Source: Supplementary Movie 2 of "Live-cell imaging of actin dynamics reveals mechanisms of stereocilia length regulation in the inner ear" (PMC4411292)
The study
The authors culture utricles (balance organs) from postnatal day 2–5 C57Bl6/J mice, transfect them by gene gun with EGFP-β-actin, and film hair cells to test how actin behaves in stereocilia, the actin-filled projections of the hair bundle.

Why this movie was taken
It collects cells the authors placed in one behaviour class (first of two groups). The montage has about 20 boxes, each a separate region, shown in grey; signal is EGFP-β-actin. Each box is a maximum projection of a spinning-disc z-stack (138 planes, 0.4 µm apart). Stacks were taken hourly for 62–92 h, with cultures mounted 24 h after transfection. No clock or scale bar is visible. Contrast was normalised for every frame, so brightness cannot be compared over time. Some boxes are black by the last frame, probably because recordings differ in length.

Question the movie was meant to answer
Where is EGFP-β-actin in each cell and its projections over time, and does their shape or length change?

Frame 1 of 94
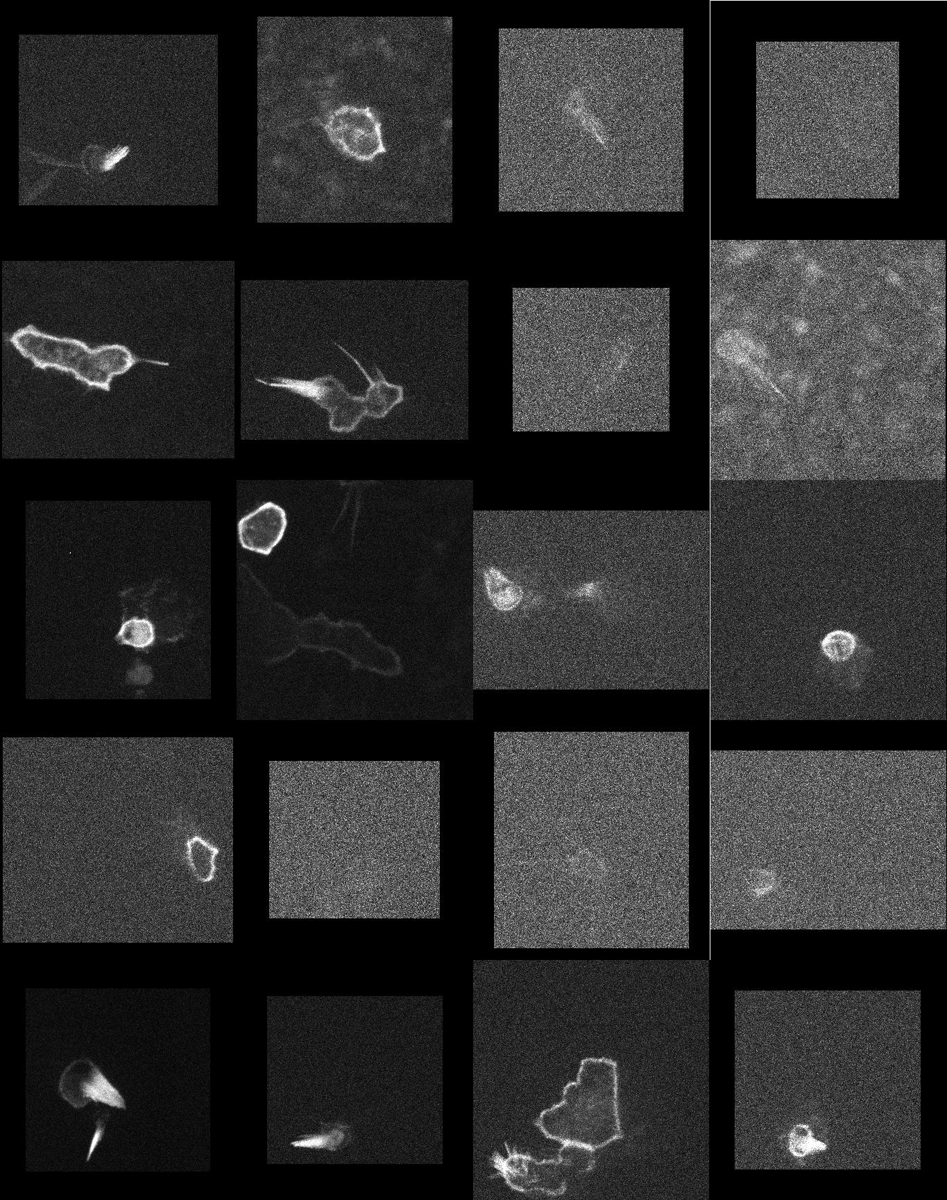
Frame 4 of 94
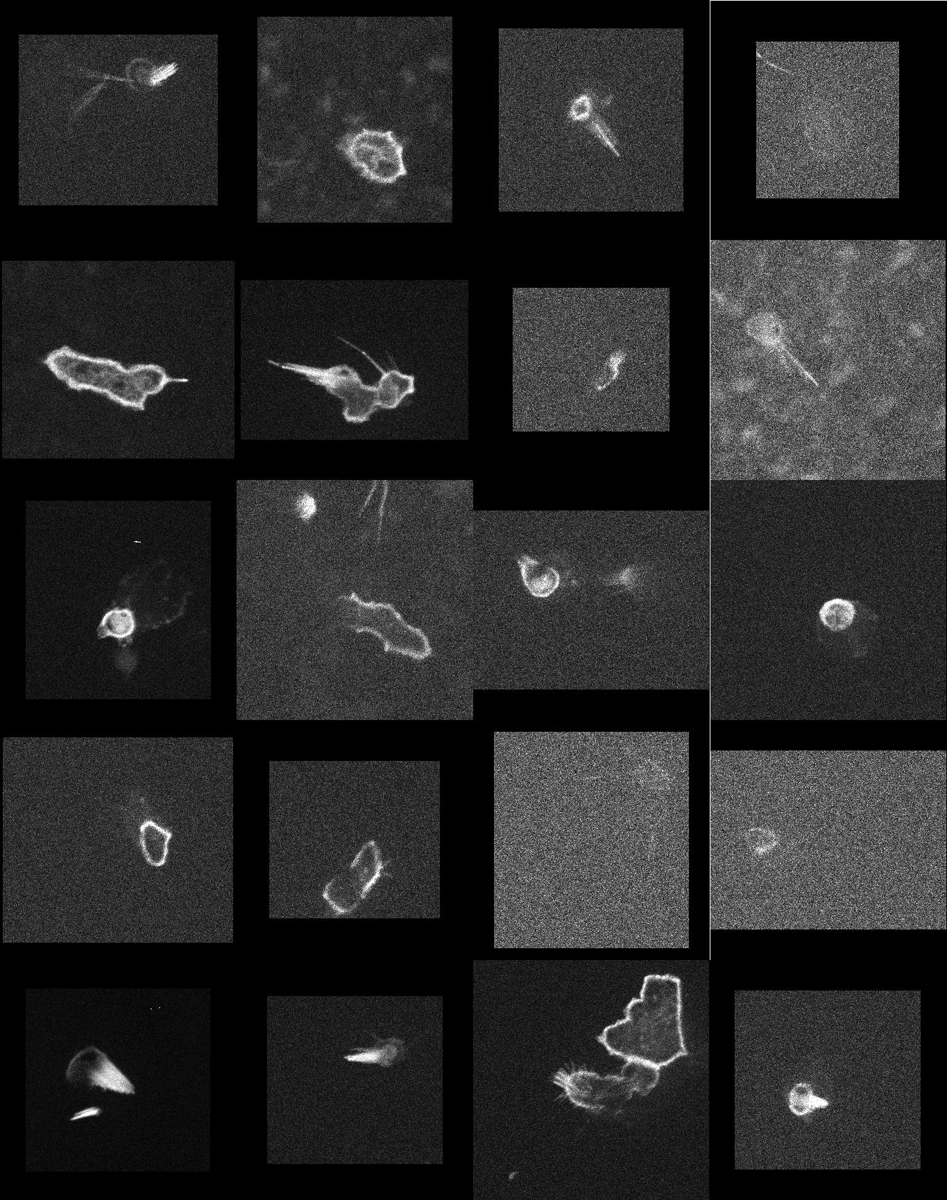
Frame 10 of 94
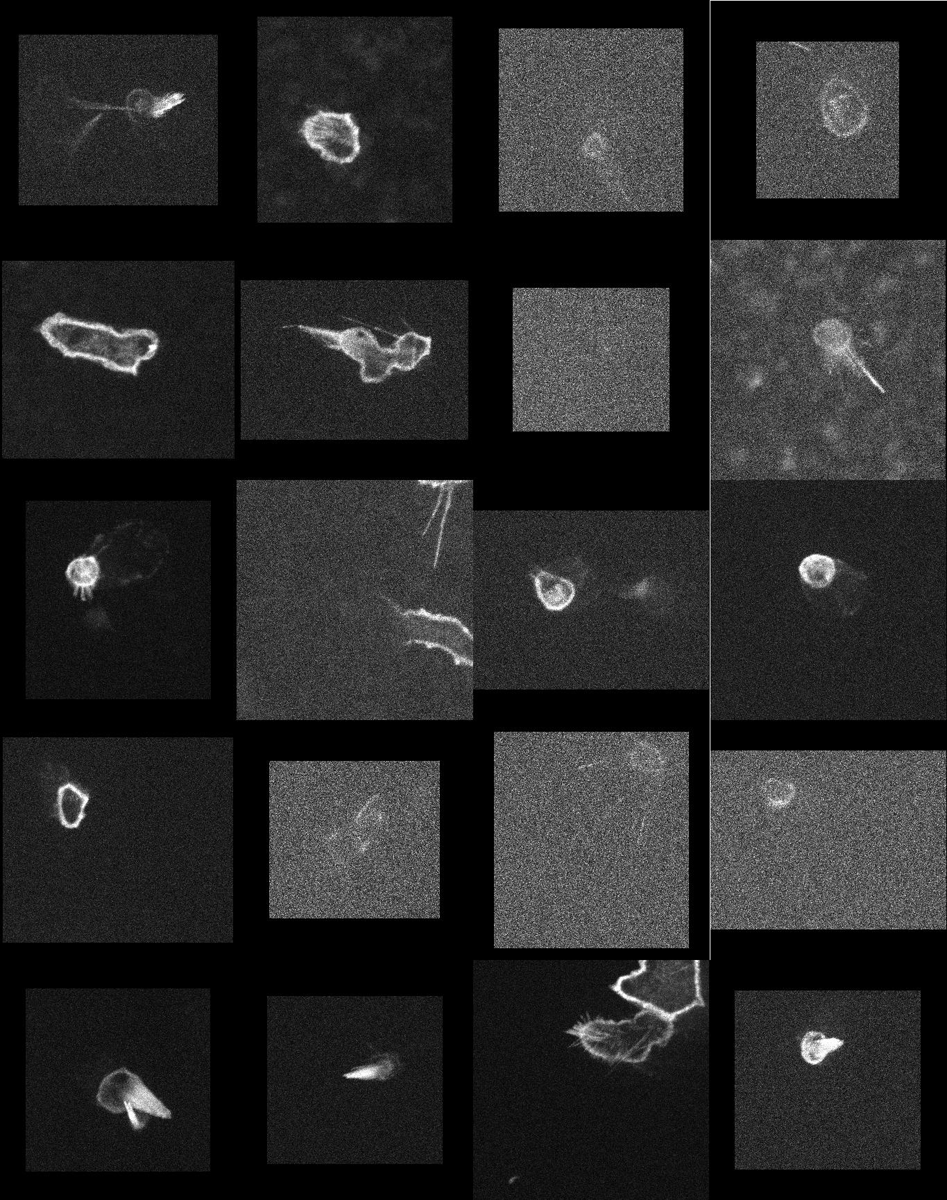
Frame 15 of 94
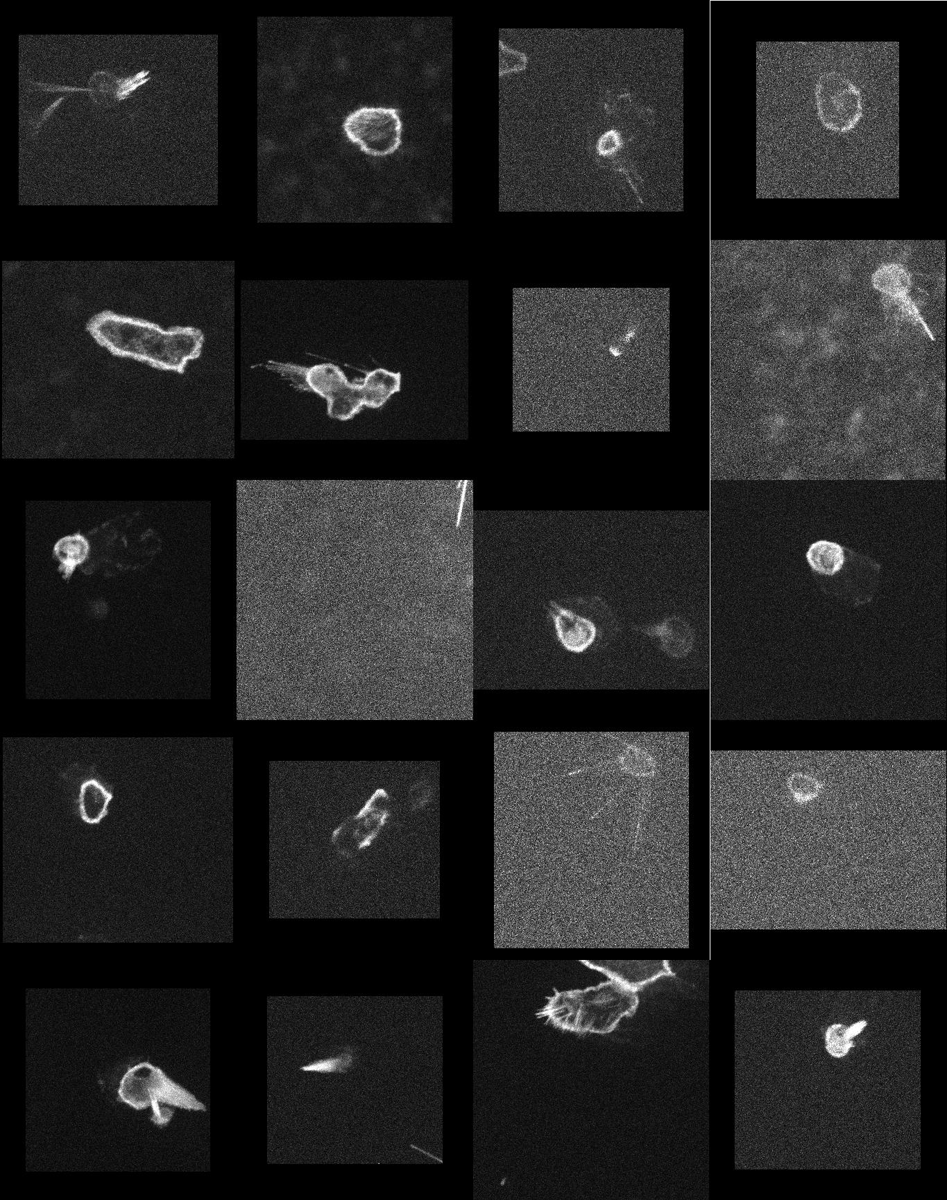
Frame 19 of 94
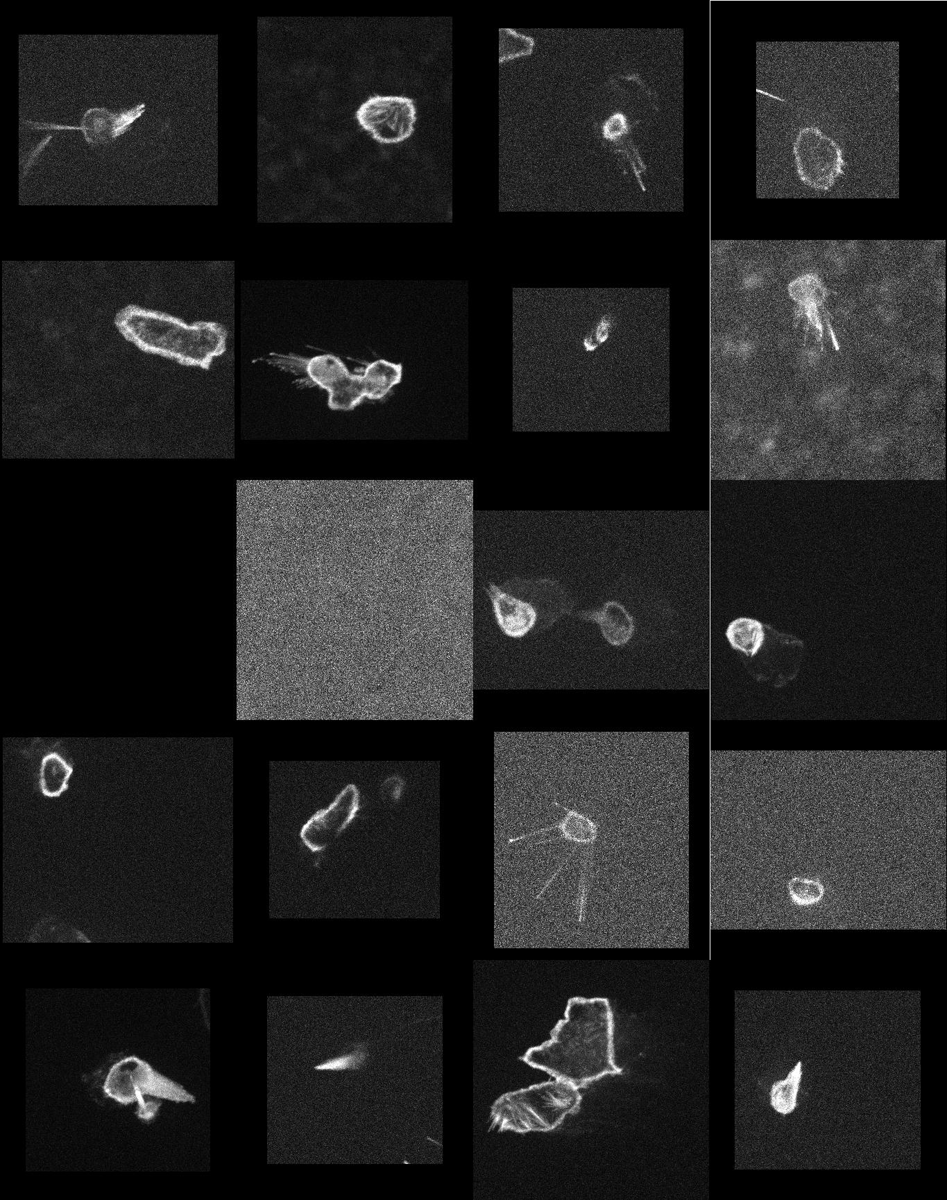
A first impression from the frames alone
Two solitary slender actin processes disappear before their cells build other projections. The notes report loss of the elongated cell's single process by about frame 10. The lobed group seems to repeat this. A thin straight process leaves its right lobe at a steep angle in frames 1-8, folds down toward the neighbouring bundle in frames 12-20, and is no longer distinct by about frames 24-25. The lobe complex carrying it then extends the second fan of stereocilia-like strands. The elongated cell later gains rods, an actin-poor spot and a corner spike at the same end that lost its process. My inference is that a transient pioneer or filopodium-like process precedes bundle assembly and may mark the future active side. Two cells could be coincidence, and in the lobed group the process may simply have merged optically with the bundle.

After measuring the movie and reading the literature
Lone actin spike shortens before bundle-like rods appear
One wide inner-ear cell loses sight of a single thin actin spike over about ten hours, roughly a day before short rods appear on it, but the second cell named does not show this, most similar cells in other movies do not clearly keep that order, and the spike may simply tilt out of view.

The finding says two cells each lose a solitary actin process before building a bundle, perhaps because the process is a pioneer. One of the two cells holds, and the pioneer reading does not. Two tests that could decide the mechanism, 3D length from the z-stacks and a cilium marker, cannot be run on these projections.

The elongated cell loses its process from view. Projected length falls from 39 to 13 px over frames 1-7, becomes a stub by frames 8-9, then a dot at the rim that is gone by frame 12. An actin-poor spot appears about frame 30 and rods by about frame 40.

The lobed group does not repeat it. Its process is distinct through frame 33 and lengthens in projection, from about 52 to 76 px by eye, as it swings over the neighbouring bundle. The second fan starts by about frames 16-20 while the process is present. The same box also appears in Supplementary Movie 5, the damaged class (template match 0.97-0.98), so it is a poor witness for normal assembly.

Among seven wide cells picked by eye, five lose a process from view. The order 'lost, then rods' is clear in only two, the elongated cell and Movie 3 bottom-left; one in Movie 6 is too sparsely sampled, and four go against it. Nor is the later side constant: rods lie in the same half as the process in the elongated cell but in the opposite half in Movie 3 bottom-left. This weakens any marking role.

A maximum projection cannot tell shortening from tilting. I compared intensity patterns along the process: a tilting rod shrinks every part equally, while loss from the base leaves the tip pattern fixed. Movie 3 bottom-left fits tilt at frames 7-11 and the elongated cell at frames 2-4. Against that, elongated frames 5-7 and Movie 3 frame 12 fit a fixed pattern better; the elongated means are 0.41 for tilt and 0.68 for fixed, and the Movie 3 means are nearly equal (0.84 and 0.82). The Movie 3 process also did not brighten. Tilt is therefore only weakly favoured, and withdrawal stays open.

The text read does not discuss such processes. Fig. 3 shows stray processes and large polygonal outlines among damaged cells; Figs 2, 5 and 6 were not opened. Resorption of surplus microvilli during bundle growth is published for cochlea. My reading is an incidental long process on remodelling, often damaged cells, with the cause of its loss unproven.

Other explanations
1. True withdrawal or resorption of the process, incidental to the bundle: about 25%. For: near-steady shortening, little cell rotation, fixed-pattern preference at frames 5-7, dot gone by frame 12. Against: proportional shrinkage at frames 2-4 and brightening, which fit tilt.
2. Pioneer process marking the future active side: about 5%. For: dark spot and rods lie in the same half in the elongated cell; the dark spot lies at the process end in Movie 3 row 2 column 1. Against: the order is clear in only 2 of 7 cells and reversed or absent in 4; rods fill the opposite half in Movie 3 bottom-left and the spike arises nearer the opposite end in Movie 3 row 2 column 1.
3. Kinocilium carrying EGFP-actin: about 8%. For: position near the dark spot, possibly the kinocilial gap in the cuticular plate; the Fig. 4 legend reports EGFP and mutant actins occasionally in the kinocilium. Against: that is not reported there for wild-type actin; bright distal segment; no cilium marker.
4. Display, focus or splicing artefact as the sole cause: about 2%. Length changes smoothly over consecutive frames despite stage jumps and per-frame contrast.

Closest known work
Nearest opened besides the source: PMC13739671 (keyword passages only). Excess hair-cell microvilli in mouse cochlea are resorbed after proto-stereocilia appear. Same: actin protrusions are lost during bundle formation. Different: cochlea rather than utricle, population counts at fixed ages rather than single-cell hourly imaging, many protrusions rather than one, loss after rather than before. PMC4411292 (source, opened): same movies, does not describe process loss. PMC7535933 (listing only): live imaging of centrioles before the bundle in embryonic utricle, not an actin process. PMC6602158 (listing only): short bundles on postnatally generated utricular hair cells. Left as new: only the single-cell time course of one long process going out of view, cause untested. Four searches gave no closer paper; they cover titles and abstracts of open papers only.

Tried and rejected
Base-first withdrawal with a preserved bright tip segment looked striking in the first kymograph of Movie 3 bottom-left. Segment and total lengths then proved to shrink together (ratio about 0.57-0.61, frames 6-11) and stretch matching fitted proportional shrinkage to frame 11, so I dropped it for those frames; frame 12 goes the other way. In the elongated cell frames 5-7 favour a fixed pattern but are very short, so it is undecided. Automatic tracing failed in several frames (elongated 8-9; Movie 3 bottom-left 2-5 and 16; row 3 column 2 from 31); those values are not used. Row 3 column 2 also shortens, but the cell is visibly tipping and shrinking, so it is not counted. One zoom montage failed and was rerun; the rerun's elongated-cell panel was centred on the wrong end and was not used. A full count of all boxes with and without a process was not made.

